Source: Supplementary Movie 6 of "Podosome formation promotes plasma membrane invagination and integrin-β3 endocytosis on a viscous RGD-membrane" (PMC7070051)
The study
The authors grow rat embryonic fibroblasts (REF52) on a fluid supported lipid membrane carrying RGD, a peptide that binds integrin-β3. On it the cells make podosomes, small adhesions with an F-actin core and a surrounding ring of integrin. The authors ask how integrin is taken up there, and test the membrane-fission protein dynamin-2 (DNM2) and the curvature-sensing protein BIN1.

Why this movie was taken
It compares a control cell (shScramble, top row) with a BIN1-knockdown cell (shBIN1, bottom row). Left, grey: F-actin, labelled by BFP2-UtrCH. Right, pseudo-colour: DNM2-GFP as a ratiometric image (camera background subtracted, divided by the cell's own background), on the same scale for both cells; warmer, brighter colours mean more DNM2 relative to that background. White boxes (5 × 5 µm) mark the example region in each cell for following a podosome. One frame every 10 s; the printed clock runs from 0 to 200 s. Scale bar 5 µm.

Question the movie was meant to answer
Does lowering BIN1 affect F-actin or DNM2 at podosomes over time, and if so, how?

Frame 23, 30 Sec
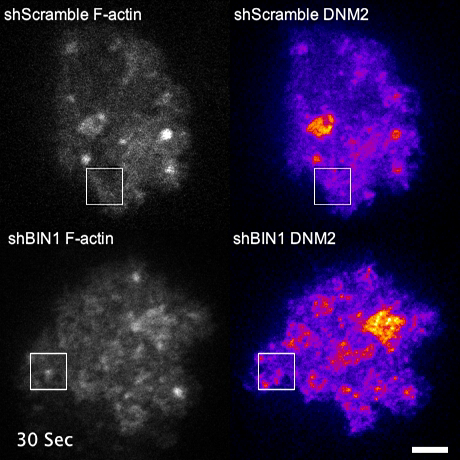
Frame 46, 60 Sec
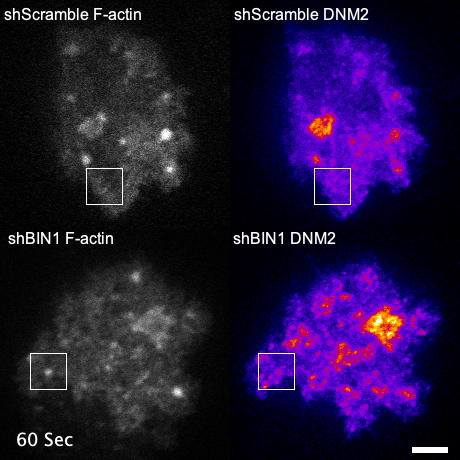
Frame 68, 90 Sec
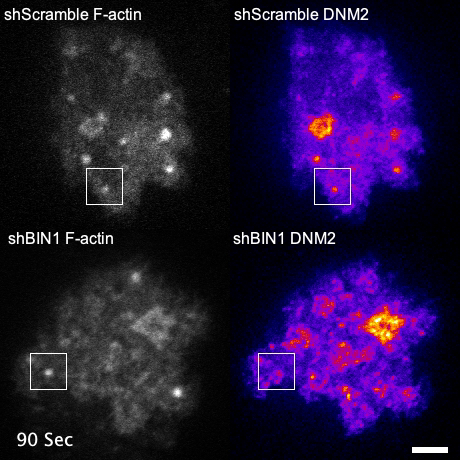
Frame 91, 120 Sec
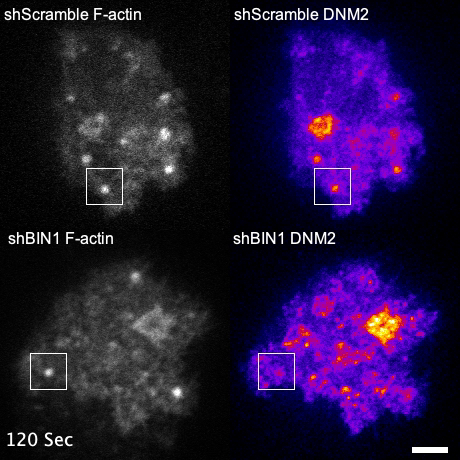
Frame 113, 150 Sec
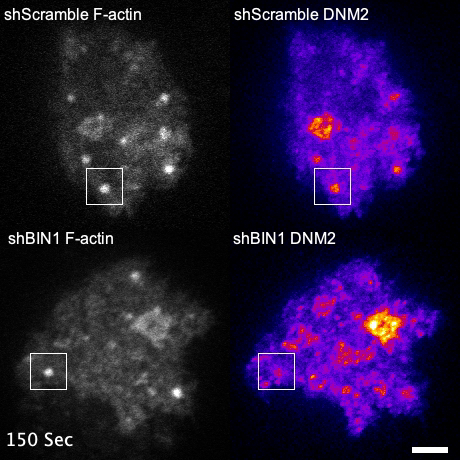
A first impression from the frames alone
Both large DNM2 assemblies become hollow, with broad or ring-like F-actin sharing the DNM2 footprint instead of forming a central core. Seen: the knockdown patch starts almost filled. It opens a DNM2-poor centre by about 60 s and keeps a small, shifting hole to 200 s, while actin beneath resolves from a diffuse area into a hollow outline around 80-110 s. The control cluster also opens, fills and reopens a gap, over broad actin with a faint rim. Established: a podosome has an actin core inside an integrin ring, so a shared hollow shape is a different layout. Inference: these may be a separate adhesion class, such as a clathrin/integrin plaque, a frustrated uptake cup or a small rosette, with the centre cleared by uptake, loss of ligand or local membrane lifting. It appears in both cells, so it probably does not depend on BIN1.

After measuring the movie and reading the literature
A dynamin patch whose gap actin shares
In one BIN1-knockdown cell, a large patch of the membrane-cutting protein dynamin-2 has a dim gap that actin shares, and the dimmest spot shifts by about 0.85 micrometres over 200 seconds, but the gap is no deeper than ordinary unevenness in such a patch could give; one control cell has a weaker, off-centre version.

A podosome has an actin core inside an integrin ring. The first reader saw that the largest dynamin-2 (DNM2) patches here look hollow, with actin sharing the shape.

What counts against a special structure comes first. Random smooth textures with the same correlation length give minima as deep as the knockdown patch's in about a third to half of trials (p=0.28-0.51). The reported hand-over is not an extreme change either: 85th-86th percentile at the refilling spot, 3rd-6th at the opening one. Across the two other movies with DNM2 and actin, only 1 of 12 patches in Movie 5 reached the threshold, barely, and 0 of 5 in Movie 3.

What is seen is still real image structure, not frame noise. Both large patches in Movie 6, 2 of 2, have a dim spot enclosed in both channels, strong in the knockdown cell (1.25-1.43) and weak and off-centre in the control (1.15). In the knockdown patch the dim spot persists, the two channels agree, and its late position is very central. Drift is negligible.

The reported course needs correcting. The knockdown patch does not start filled: a gap exists at 0-60 s, and the minimum later lies about 0.85 µm away. The midpoints, 81±6 s for DNM2 and 91±4 s for actin, do not separate. The control is not an equivalent ring. With one cell per condition, independence from BIN1 cannot be judged.

The cause is untested. Movie 6 has no ligand, integrin, clathrin or membrane channel. The most economical reading, by inference, is a large RGD/integrin cluster loaded with endocytic machinery, with a patchy, remodelling interior (about 60%). Movie 3 has a comparable clathrin-rich patch on RGD; Movie 1 shows Dab2 rims over filled integrin; one Movie 5 cluster has ring actin with RGD in the middle. Local membrane lift-off is a serious rival (about 28%), because DNM2 and actin change together (r=0.80). A membrane marker or interference reflection on such patches would decide.

The source paper shows these patches in Fig. 6f and defines non-podosome adhesions in Fig. 4, but the text read does not describe the gap; Supplementary Fig. 9 adds only the knockdown blot and related images. The nearest earlier paper already places dynamin-2 and clathrin on such clusters. What remains as new is small: a shared dim spot in two patches that shifted in one.

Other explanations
1. Local lift-off or uneven height, dimming both channels together (about 28%). For: same place, change maps r=0.80, lag unresolved. Against: gap DNM2 about 1.9-2.0 against surround 1.02, mild only, since blur would fill a small gap. Needs a cell-membrane marker or IRM; cannot be run. RGD in Movie 5 is on the substrate and does not exclude it.
2. Small podosome rosette (about 7%). For: dynamin and actin share a ring in v-Src rosettes. Against: broad dim actin, no ring of bright dots; outline shrinks (782 to about 670 px).
3. True inverted adhesion or frustrated cup with an organised cleared centre (about 5%). For: central late position. Against: depth within texture.
4. Ordinary podosome: actin is lowest in the gap, so unlikely.
5. Channel bleed-through: unlikely; the bright boxed shBIN1 actin spot has little DNM2. Not measured formally.

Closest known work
Nearest: PMC4846324 (opened, passages): on RGD-membranes, integrin-β3 clusters recruit Dab2, clathrin, AP2, epsin1 and dynamin2, with long-lived puncta. Same system and proteins. Left as new: only the shared actin/DNM2 dim spot in 2 patches and its shift in 1.
PMC7070051 (source, opened): non-podosome clusters with clathrin and DNM2; gap not mentioned.
PMC3857171 (opened, passages): dynamin-2 colocalises with actin around v-Src rosettes, sharpest at the inner rim; these expand and digest matrix.
PMC5511353 (opened, passages): clathrin plaques contain dynamin, with actin around them.
PMC6800454 (opened, passages): podosome actin cores exclude RGD; opposite layout.
PMC6148028, PMC10225744, PMC5765046: abstracts only.

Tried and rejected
'Opens from a filled patch' and 'actin starts diffuse': rejected. Control as an equivalent central ring: rejected; weak off-centre spot kept. Gap deeper than texture: not shown. Hand-over as a distinct event: not shown. DNM2 before actin: unresolved. Drift or translation as cause: excluded. Movie 3 ring: actin 0.81-0.90 but DNM2 1.08-1.22 and clathrin 1.30-1.53 in the centre, so opposite for DNM2. Movie 5 lower cluster: RGD-depleted, podosome-like, not counted. BIN1 independence: one cell per condition, untestable. The first survey script crashed and was fixed.

